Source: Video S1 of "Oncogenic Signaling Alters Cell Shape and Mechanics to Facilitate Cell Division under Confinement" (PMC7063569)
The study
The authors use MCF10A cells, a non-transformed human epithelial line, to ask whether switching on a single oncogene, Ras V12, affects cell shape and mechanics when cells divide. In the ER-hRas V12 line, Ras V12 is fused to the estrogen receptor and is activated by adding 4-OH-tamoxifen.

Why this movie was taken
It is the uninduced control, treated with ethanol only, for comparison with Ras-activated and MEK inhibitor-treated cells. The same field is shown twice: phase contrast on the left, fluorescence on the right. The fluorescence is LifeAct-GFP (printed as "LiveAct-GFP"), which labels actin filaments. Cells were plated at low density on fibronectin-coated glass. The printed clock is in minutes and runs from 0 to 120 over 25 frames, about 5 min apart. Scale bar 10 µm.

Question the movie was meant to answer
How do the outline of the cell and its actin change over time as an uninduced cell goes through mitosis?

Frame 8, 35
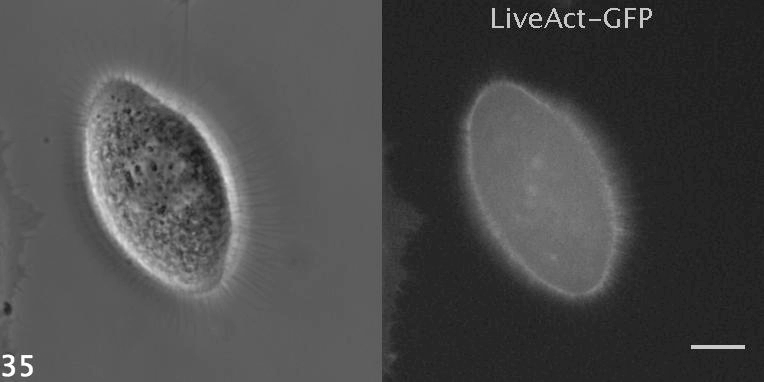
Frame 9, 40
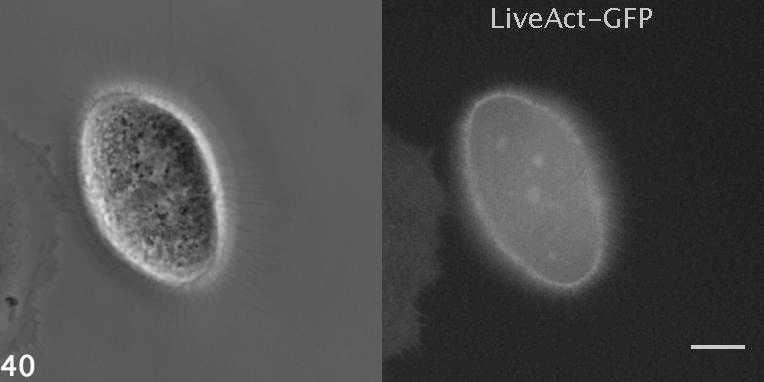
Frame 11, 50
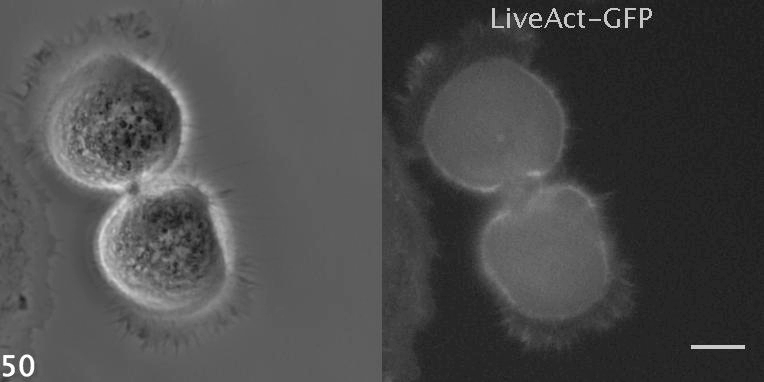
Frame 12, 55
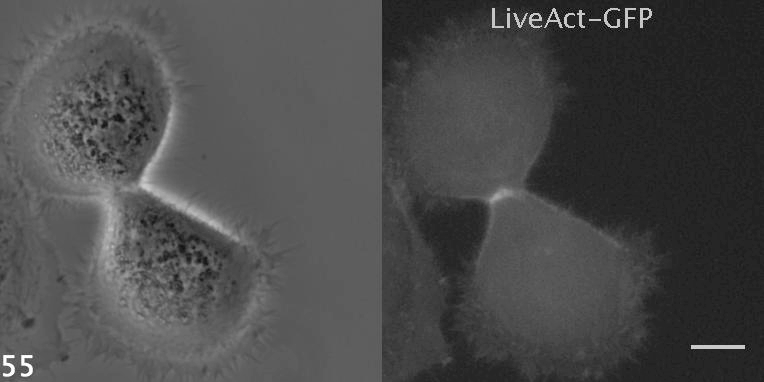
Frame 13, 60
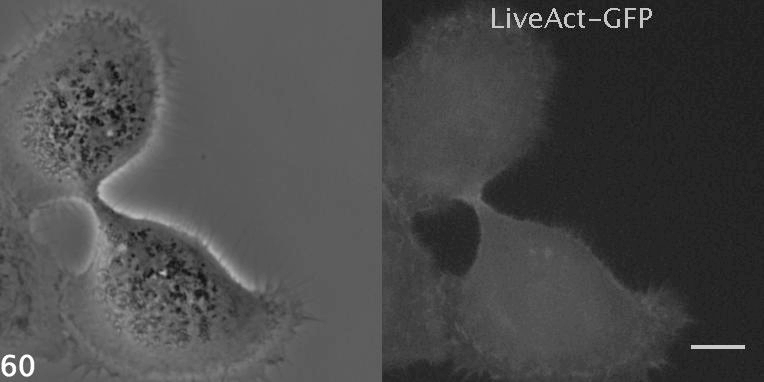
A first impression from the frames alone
Small polar protrusions appear before any furrow is visible, near where the first lamellae emerge. Frames: at clock 45 the cell is still an unfurrowed oval, but its LifeAct rim already carries a small bump on the upper shoulder and a small spike at the lower tip. Both were absent or unclear at 40. By 50 the neck is nearly closed and ruffled lamellae extend from broadly the same two regions. Established: polar cortex relaxation, including blebbing, is known in anaphase of other cells. Inference: the poles may be locally released before or as the equator contracts, so respreading sites could be chosen before the furrow forms. This pushes the notes' early-respreading observation one frame earlier. A 5 min interval and one cell cannot give the order within anaphase.

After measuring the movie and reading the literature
Tiny pre-division spikes are probably retraction-fibre roots
In one control cell about to divide, one tiny actin spike and one weak bright spot appear near its two ends, but they lie among the thin tethers that held the rounded cell to the glass, so they are more likely tether roots than early signs of the daughters spreading.

What cannot be tested here: whether the cell was in anaphase (no DNA label), and whether the spike grew before the furrow (5 min interval). The evidence is one clear spike and one weak spot in 1 control cell.

A cultured epithelial cell that rounds up to divide stays tied to the glass by thin actin tethers, the retraction fibres, and the daughters later spread back along them. The question was whether two small actin bumps at the ends of this cell, seen at clock 45 before any furrow, are the first step of that respreading.

The lower spike is real. It stands about 1 µm above the outline at three thresholds, has the strongest local actin excess on that contour (z = 9.8), and appears in phase. The upper bump is weak (z = 4.6), 28° off the long axis, and the same shoulder carried a stronger excess at clock 40. So the observation is half right.

The interpretation is not supported. From clock 35 to 45, actin just outside the rim at both poles follows dark radial lines in phase, beyond shifted controls, and still does when the two bumps are left out. The fan stays fixed on the glass between clock 40 and 45, with no drift. Roots of retraction fibres at a margin still moving inward explain this best. The weak point is that neither bump could be followed out along one particular fibre: farther out, the lines at their angles are ordinary.

Signs of anaphase are missing. The cell does not elongate from clock 40 to 45 (216 to 212 px). The polar actin rim falls about 9% while the equator does not, which favours polar release, but it only returns to its clock-35 level. The source paper's own rule would call this frame metaphase.

The bumps do not clearly predict the lamellae. At clock 50 the lower lamella spans about 115°, so a match is easy; the upper bump falls at the edge of its arc.

Of two other movies, neither shows such a spike, and only one is a fair test: in the MEK inhibitor cell the free pole stays smooth until after furrowing. The Ras cell is out of focus at the key frame; its earlier rim projections are plain retraction fibres.

Figure 2A prints these very frames at t = 20 and 25 without comment. Respreading along retraction fibres in this line is described in PMC7614879, and polar actin clearance before the furrow in PMC8490981. What remains is one spike: low interest, about 8% chance of a true early outgrowth.

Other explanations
1. Early polar release or first respreading outgrowth, in early anaphase (about 15%). For: the lower spike is sharp, at the pole, and 5 min before a lamella arc that includes it. The polar LifeAct rim falls from 1.072 to 0.978 between frames 9 and 10 while the equator is flat (0.835, 0.842). Against: the frame-8 polar rim was 0.984, so frame 10 only returns to it, and focus or normalisation could do this; no elongation; the lower margin is moving in; the upper bump misses the lamella centre by about 60°; in the 1 usable other movie the furrow precedes the protrusion. A 5 min interval cannot exclude it.

2. Polar bleb (about 3%). Against: narrow, phase-dark and actin-filled when first seen; no rounded, actin-poor bulge. A bleb that filled within 5 min cannot be ruled out.

3. Focus, compression or noise (about 7%; more likely for the upper patch). Against, for the lower spike: z = 9.8, three thresholds, and the separate phase image shows it. Compression blocks are visible in the background.

4. The features choose later lamella sites: not testable with two features. The lower arc spans about 115°, so 1 of 2 clearly inside is easy by chance.

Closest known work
Nearest: PMC7614879 (opened): same group, same MCF10A ER-HRas V12 LifeAct-GFP line, 5 min imaging. Rounded cells stay attached by thin, actin-rich retraction fibres, and daughters respread along them into the mother's footprint; control and MEK-inhibited cells do so, Ras V12 cells less. Same: the structures I think are seen, and why they lie near later lamellae. Differs: passages read do not describe a single pre-furrow spike. Left as new: only the possibility that one fibre root grows before the furrow, untested.

PMC8490981 (opened): HeLa LifeAct/H2B; modest loss of polar actin and elongation in early anaphase while the furrow is still being specified. Same: proposed order, poles changing before a furrow is seen. Differs: actin clearance in many cells with DNA marked, not a protrusion; this cell shows no elongation.

PMC8065111 (abstract only): polar actin depletion in anaphase. PMC4910015 (abstract only): cortex at the proximal ends of retraction fibres is patterned and linked to the spindle axis.

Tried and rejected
First contour script failed on array shape and was rerun. A polar-relaxation test looked positive between frames 9 and 10, but frame 8 had the same polar rim level, so it is not used as support. Separated chromosomes or a metaphase plate could not be read in blurred frames 9-10. Mapping features to lamellae: the lower fits a very wide arc, the upper fits poorly. Following each feature outward along a single persistent fibre: not shown, so I lowered my fibre-root probability from 80% to 75%. High scores at the top of the MEK movie come from the frame edge, printed label and neighbour contact and were ignored. Searches for kinetochore PP1 polar relaxation, polar blebbing and protrusion along retraction fibres gave no paper on pre-furrow polar spikes.

